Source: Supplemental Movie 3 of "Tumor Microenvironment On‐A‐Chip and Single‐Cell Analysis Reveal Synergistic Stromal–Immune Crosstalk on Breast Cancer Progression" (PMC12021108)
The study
The authors culture human triple-negative breast cancer cells (Sum159) in a 3D gel in a microfluidic chip, next to a stroma region with or without patient-derived cancer-associated fibroblasts (CAFs) and macrophages, and compare how each cell type behaves in the different combinations.

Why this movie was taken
It records CAFs in the two-cell-type condition (CoCAF: Sum159 plus CAFs, no macrophages). CAFs are unlabeled and seen in the grayscale transmitted-light image; Sum159 cells express mCherry (red). The stroma gel is collagen I. Single panel, 10× objective, started after about 48 h of co-culture; one frame every 45 min, clock 00:00 to 16:30 (h:min). Scale bar 50 µm. Numbered dots and lines (1 blue, 2 green, 3 red) are manual tracks of individual cells; the red track is not fluorescence. The file number differs from the movie number, and a similar movie exists with macrophages added; the identification rests on the caption and the tracked unlabeled cells.

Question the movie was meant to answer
How do individual CAFs move through the 3D stroma when cancer cells are present, in speed, direction and distance?

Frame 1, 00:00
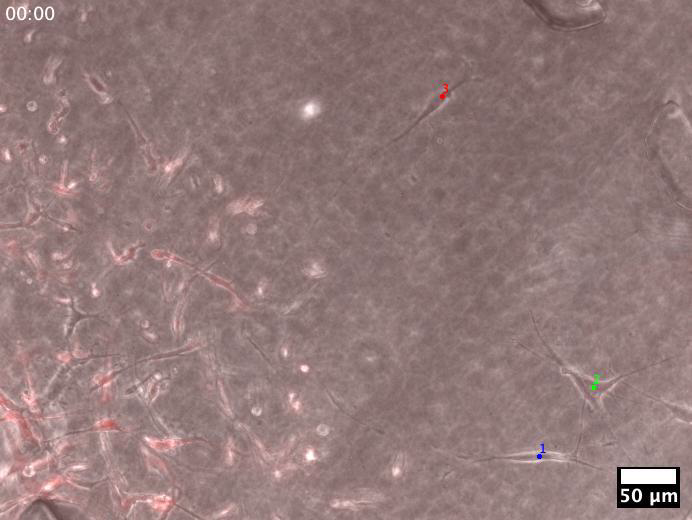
Two migratory cell populations share a collagen I matrix here: mCherry-expressing Sum159 cancer cells and unlabeled patient-derived CAFs, with no macrophages added. In 3D collagen, fibroblasts are known to move by extending long, thin protrusions between fibers, gripping them through integrins, then using actomyosin contraction to pull the nucleus and rear forward. They can also align or digest the matrix, and tumor cells and CAFs exchange secreted signals. The movie asks how fast, how far and in which direction individual CAFs travel with cancer cells nearby.

After about 48 h of co-culture, the Sum159 cells crowd one side of the field. Many are elongated, fitting a mesenchymal, invasive habit, while others are rounded. Unlabeled branched cells among them are probably CAFs, though dim mCherry could hide some cancer cells.

The three tracked CAFs lie in sparsely populated gel away from that crowd, already spread and anchored. CAFs 1 and 3 are bipolar spindles, each over 100 µm from tip to tip, so each has a defined axis along which it could move. CAF 2 is multipolar, its arms reaching in several directions, suggesting competing pulls and no settled front. One still frame cannot show which end leads, or whether any cell is heading toward the tumor cells.

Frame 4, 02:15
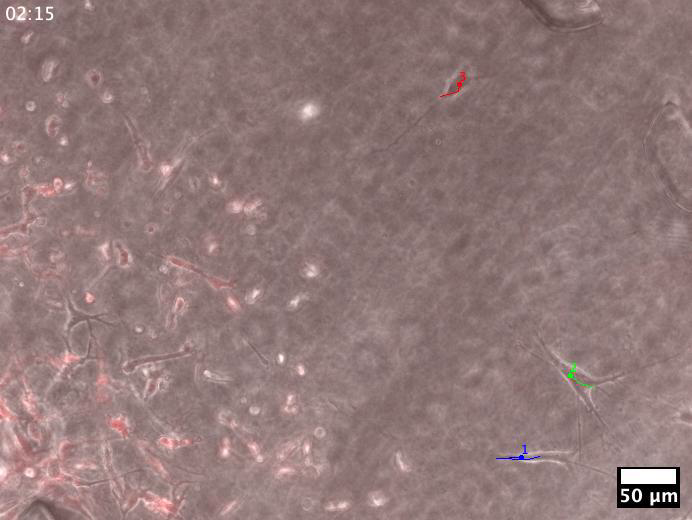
The three CAFs hold long anchors in the collagen, and only CAFs 2 and 3 really move their bodies. CAF 1's track runs almost 40 µm toward the Sum159 crowd by 01:30 and then most of the way back to the start, but its body stays within about 6 µm while its tumor-side process shortens. The marker was probably placed along the process, so the cell is losing a protrusion rather than advancing. Its far end stays put, touched by a thin process descending from CAF 2.

CAF 3 moves about 17 µm away from the tumor cells, starting in the first 45 min. Its body compacts and its old tail-side process is left as a thin strand, as expected if contraction pulls the body forward before the rear adhesions release. CAF 2's body shifts about 10 µm toward the tumor side, nearly all in the first step, then holds with its arms spread. Its opposite arm thins, but several axes still compete.

Several elongated Sum159 cells shorten or round up, while a branched, probable CAF among them grows a new process without moving its body.

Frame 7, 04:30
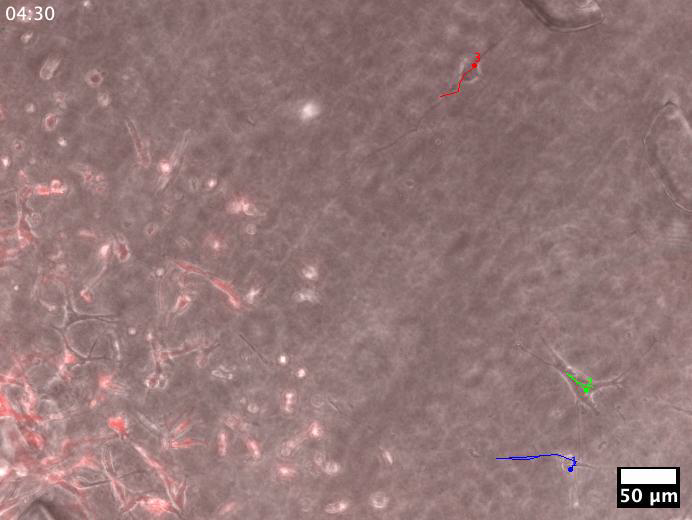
CAF 1 pulls in its whole tumor-side half and now shifts away from the Sum159 cells. Its long process on that side disappears by 03:00, the body gathers into a small bright profile, and by 03:45 that body lies about 20 µm farther out, fastest in the first 45 min. The track covers some 50 µm because its marker started on the process. Rapid retraction probably reflects adhesion release with actomyosin contraction. The cell then slows and turns where CAF 2's thin descending process reaches it, and a process now points across its old axis. Contact or a shared collagen fiber could redirect it, but neither is resolved.

CAF 2 stays where it is. Its track steps back more than 20 µm by 03:45, yet the body moves only 2–3 µm and the arms stay spread, so the marker changed position on a stalled cell.

CAF 3 is the most persistent, moving roughly 20 µm farther from the tumor side in shrinking steps. A thin process now extends ahead while the old tail remains.

Among the tumor cells, the branched probable CAF remodels its arms while its body stays in place.

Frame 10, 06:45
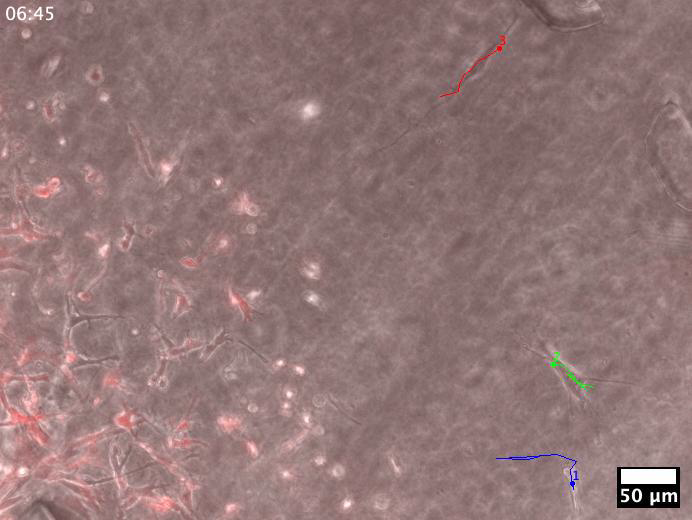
CAF 2 breaks its stall: its body moves about 15 µm toward the Sum159 side by 06:45, nearly all of it after 06:00. The track shows almost 40 µm because its marker runs ahead toward the tumor-side end. The body stretches into a spindle while its opposite arm thins to a straight thread, so one axis is beginning to win over the others. Its descending process toward CAF 1 is no longer clear.

CAF 1 commits to its turned axis. Its compact body narrows and follows the new process by about 20 µm, the track's small backward slip at 06:45 being absent from the body. Keeping this direction without obvious contact fits guidance by local collagen, though fibers are not resolved.

CAF 3 extends its front process toward the large structure, and its compact body lengthens and follows by about 10 µm. The larger final step of the track is mostly the marker entering that process. The tail is still joined to the cell, so rear release lags behind forward movement.

Among the tumor cells, a long Sum159 profile separates into two shorter cells with new protrusions. No rounding precedes this, so touching neighbors parting seems likelier than division. The branched probable CAF again stays in place.

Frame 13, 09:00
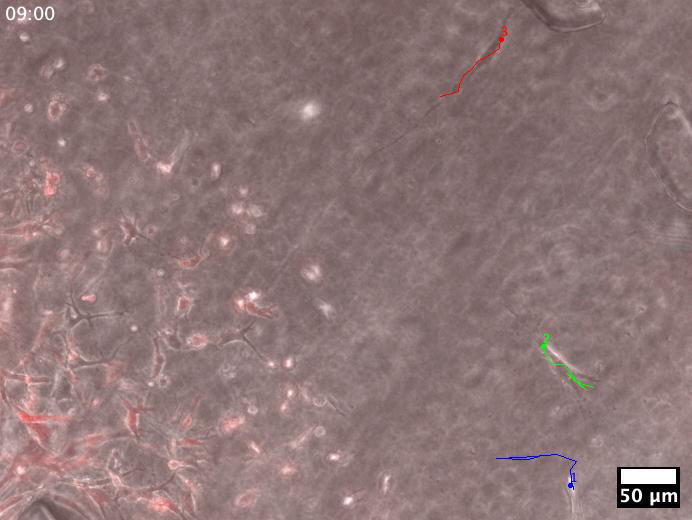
CAF 2 gathers behind its tumor-side end. Its body shifts about another 10 µm that way by 07:30 and then holds, although the track goes on to gain almost 20 µm. The straight thread on its opposite side fades through 08:15, and by 09:00 the body is a compact, bright spindle. Probably the rear adhesions released and contraction drew the cell together along the winning axis.

CAF 1 barely moves, though its process still reaches along the turned axis. It seems to hold its polarity without enough net traction to advance.

CAF 3 brings its body up behind its front process, about 15 µm farther from the tumor cells by 08:15, then pauses. The link between body and old tail thins until it can no longer be followed by 09:00. A round remnant marks the inner end of the strand, so the cell has probably pulled free and left part of its rear in the gel.

In the tumor crowd, an elongated Sum159 cell within a chain of touching cells rounds up between 08:15 and 09:00. The neighbor that sends out new processes shows little mCherry, so it is probably a CAF. Detachment or early mitosis could explain the rounding.

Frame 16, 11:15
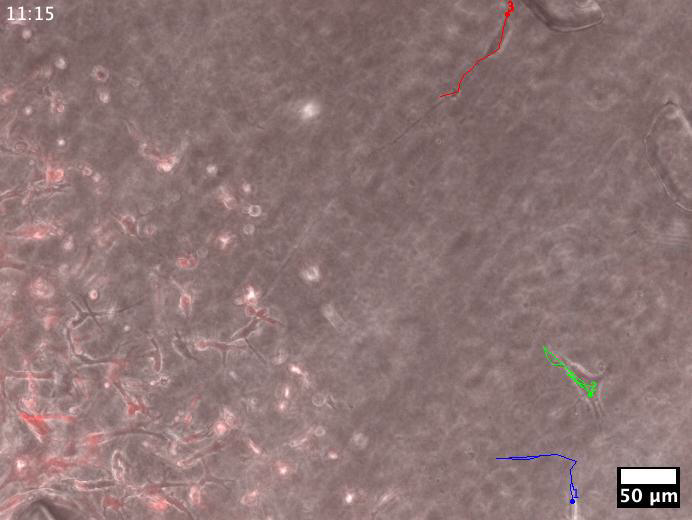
CAF 2 reverses polarity and gives back most of its advance. Its body moves about 23 µm away from the Sum159 cells, slowly at first and then about 10 µm per step, while the track exaggerates this to about 60 µm because its marker swaps ends. The compact spindle dims and spreads, and a fan of processes forms at the end facing away from the tumor, so the former rear probably became the new front.

CAF 1 resumes advancing along its turned axis, about 15 µm in fairly even steps, so traction has probably recovered. CAF 3's body gains about 10 µm away from the tumor and begins to pass beside the large structure, its front nearing the image edge. Its old strand stays fixed in the gel with the round remnant at its near end, while the cell's own rear draws farther from it. The structure therefore did not block this cell, and the strand no longer visibly holds it.

In the tumor crowd, the rounded Sum159 cell puts out a process by 10:30 and by 11:15 stretches to its branched, probably fibroblastic neighbor. No daughter pair is evident, which favors temporary detachment over mitosis. In other 3D collagen co-cultures, cancer cells adhere to and migrate on fibroblast protrusions (PMC6342997).

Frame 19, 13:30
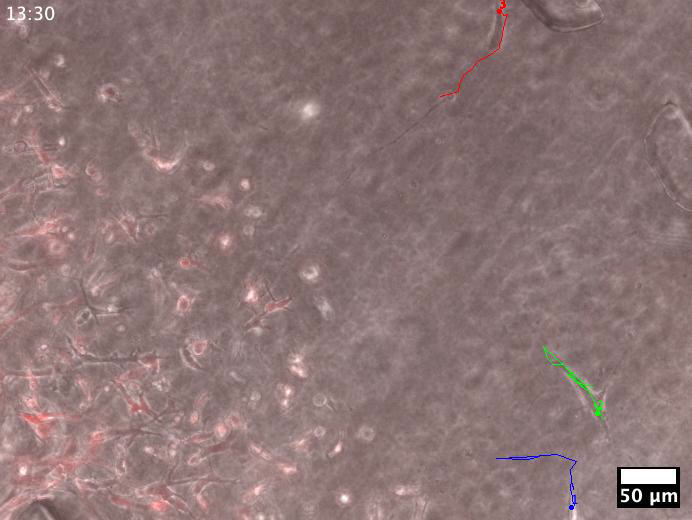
CAF 2 keeps moving in its reversed direction, its body shifting almost 20 µm farther from the tumor side to about its starting position. Its track swings back and forth meanwhile (about 25 µm out by 12:00, 17 µm back, then 9 µm out), but the body makes no such swings, so the marker was alternating between body and front process. The fan narrows to a Y with one main outward process, as if a single front were winning.

CAF 1 gains only about 5 µm, stalling again with its process still out. CAF 3's visible rear creeps about 7 µm outward along its curved course. No link to the abandoned strand can be seen, so a tether does not explain its slowness. Both lie at the image edge, where leading ends are hidden.

Among the tumor cells, the branched probable CAF parts into a star-shaped cell and a long cell, so it was probably two touching cells. The long one straightens and reaches a Sum159 cell, at least in projection. Nearby, the restretched Sum159 cell loses its neighbor by 12:00 and rounds up again, while that neighbor stays in contact with another Sum159 cell, supporting detachment.

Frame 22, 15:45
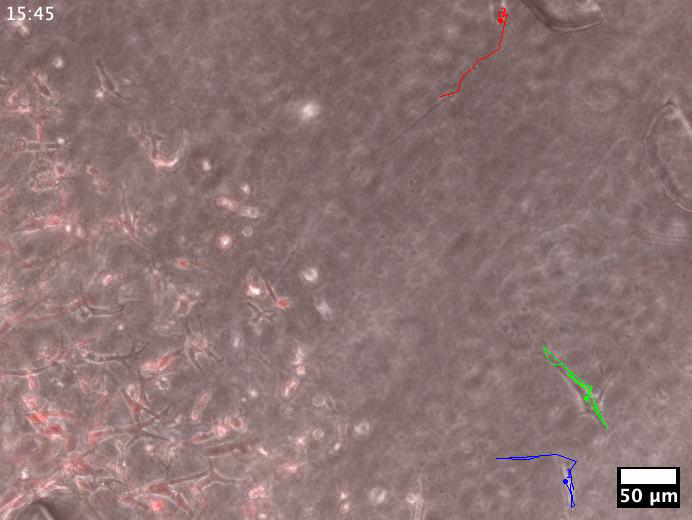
CAF 1 turns back while CAF 3 leaves the field. CAF 1 gives back almost 25 µm along its turned axis in uneven steps. A faint extension appears ahead of the body, toward the corner of its path, by 14:15, and the whole body is back in view by 15:45. The cell has therefore probably begun to pull from this end, not just lost grip at the other.

CAF 3's rear moves about 25 µm outward, nearly 20 µm of it between 15:00 and 15:45, leaving little more than its end at the image edge. Its track slips back about 10 µm only because the marker stays on the part still visible. Its abandoned strand remains in the gel, almost 80 µm behind.

CAF 2's track goes about 14 µm farther out, pauses, then jumps over 30 µm back toward the tumor side. Its body hardly moves and a long thin process still points outward, so the jump is the marker shifting from process to body, not a reversal.

Among the tumor cells, the long probable CAF withdraws from the Sum159 cell by 14:15 and branches its end, so that contact was brief. The Sum159 cell then elongates obliquely. At the crowd's edge, a rounded, two-lobed Sum159 profile gives way to a spindle by 15:00; whether it was one cell or two is unclear. Another rounded cell nearby becomes a doublet at 15:00 and two bodies by 15:45, which could be a division or two overlapping cells parting.

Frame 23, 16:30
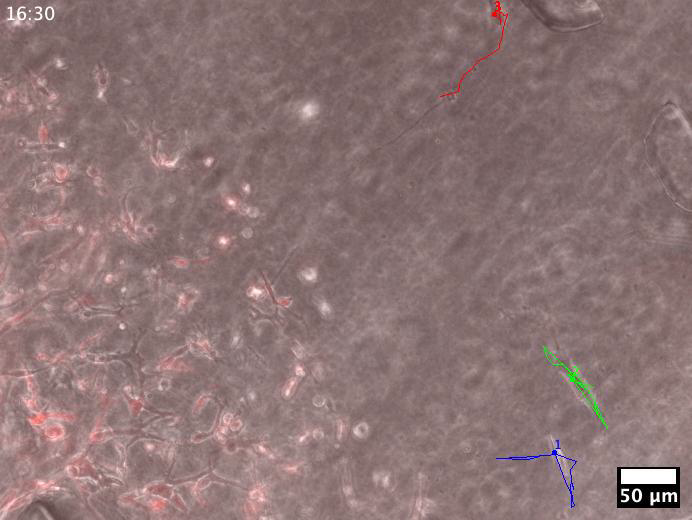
CAFs 1 and 2 now move back toward the tumor side. CAF 1 makes one of its larger steps, about 30 µm, past its corner onto its original path. Its bright body comes with the marker and a short process points ahead, so its polarity has truly reversed.

CAF 2's body shifts about 15 µm, its first large tumorward move in many hours, and the track over 20 µm. Its side arm fades, its outward process shortens and its spread body gathers into a bright spindle, so the cell probably contracts after releasing some adhesions. Of CAF 3 only an end remains at the image edge, so its short track step says little. Its strand and round remnant stay where the cell left them.

CAFs 1 and 2 thus finish near where they began despite long paths, while CAF 3 ends almost 90 µm farther out by its track, and probably more. Three cells sharing a gel show no common pull toward the cancer cells.

Among the tumor cells, the oblique Sum159 cell spreads into a triangle as its star-shaped neighbor draws in its arms. A rounded pair becomes a cluster of small round profiles; division, blebbing or clustering could explain it.

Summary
CAFs in collagen probably move by extending processes, gripping the matrix and contracting to pull the body forward; adhesions and forces were not imaged. At 00:00, CAFs 1 and 3 are spindles and CAF 2 is multipolar, all away from the Sum159 crowd. CAF 1 first loses its tumor-side process while its body stays put, then contracts away from the tumor, turns near CAF 2's process by 04:30 and follows the new axis until about 13:30. By 16:30 it has returned close to its origin. CAF 2 moves tumorward, mostly between 06:00 and 07:30, and becomes a compact spindle by 09:00. It then reverses, is back at its starting position by 13:30, and contracts tumorward again at the end. CAF 3 moves away from the tumor cells throughout, parts from its old tail around 09:00 and has almost left the field by 15:45. Sum159 cells repeatedly elongate, round up and respread among branched probable CAFs. CAF polarity is thus lasting in one cell and reversible in two.

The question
The movie answers this partly. By the manual tracks, CAF 3 travels roughly 140 µm at about 8 µm/h, ending nearly 90 µm from its start, away from the cancer cells (00:00, 09:00 and 16:30). CAFs 1 and 2 trace about 225 and 300 µm (roughly 14 and 18 µm/h) but finish within about 20 µm of their starts (compare 00:00 with 16:30). Marker shifts between body and process inflate these speeds. The visible bodies travel only about 145 µm (CAF 1) and 115 µm (CAF 2), or 7–9 µm/h, similar to CAF 3, so the cells differ more in persistence than in speed. No common direction appears. Three cells, two-dimensional tracks, image-edge losses and no CAF-only control mean the influence of cancer cells cannot be judged.

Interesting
1. CAF 3 leaves its tail behind. The link to the body fades by about 09:00, a round remnant several µm across sits at the strand's inner end, and the strand is still in place at 16:30. Migrating cells are known to leave retraction fibers with vesicles of about 0.5–3 µm (PMC9786993); this remnant looks larger, so it may be a torn-off piece of the rear, and the strand could be partly aligned collagen. I am confident that they stay while the cell leaves, but not about their nature. Membrane labeling with collagen reflection imaging would test this.

2. CAF 2's body shuttles along nearly one line, and CAF 1 returns along the general course of its turned path. They may follow aligned fibers or channels they opened themselves. The pattern is clear in CAF 2, but the cause is a guess. Imaging collagen before and after passage, with protease or contractility inhibitors, would separate these.

3. One Sum159 cell rounds by 09:00, restretches to a branched, probable CAF by 11:15 and rounds again by 12:00 as they part, without evident daughters. It may cycle between attached and rounded states with fibroblast contact; other cancer cells adhere to fibroblasts through integrin α5β1 and fibronectin (PMC6342997). I am moderately sure it did not divide, because cells overlap in projection. A nuclear and cell-cycle reporter, with integrin blocking, would test this.

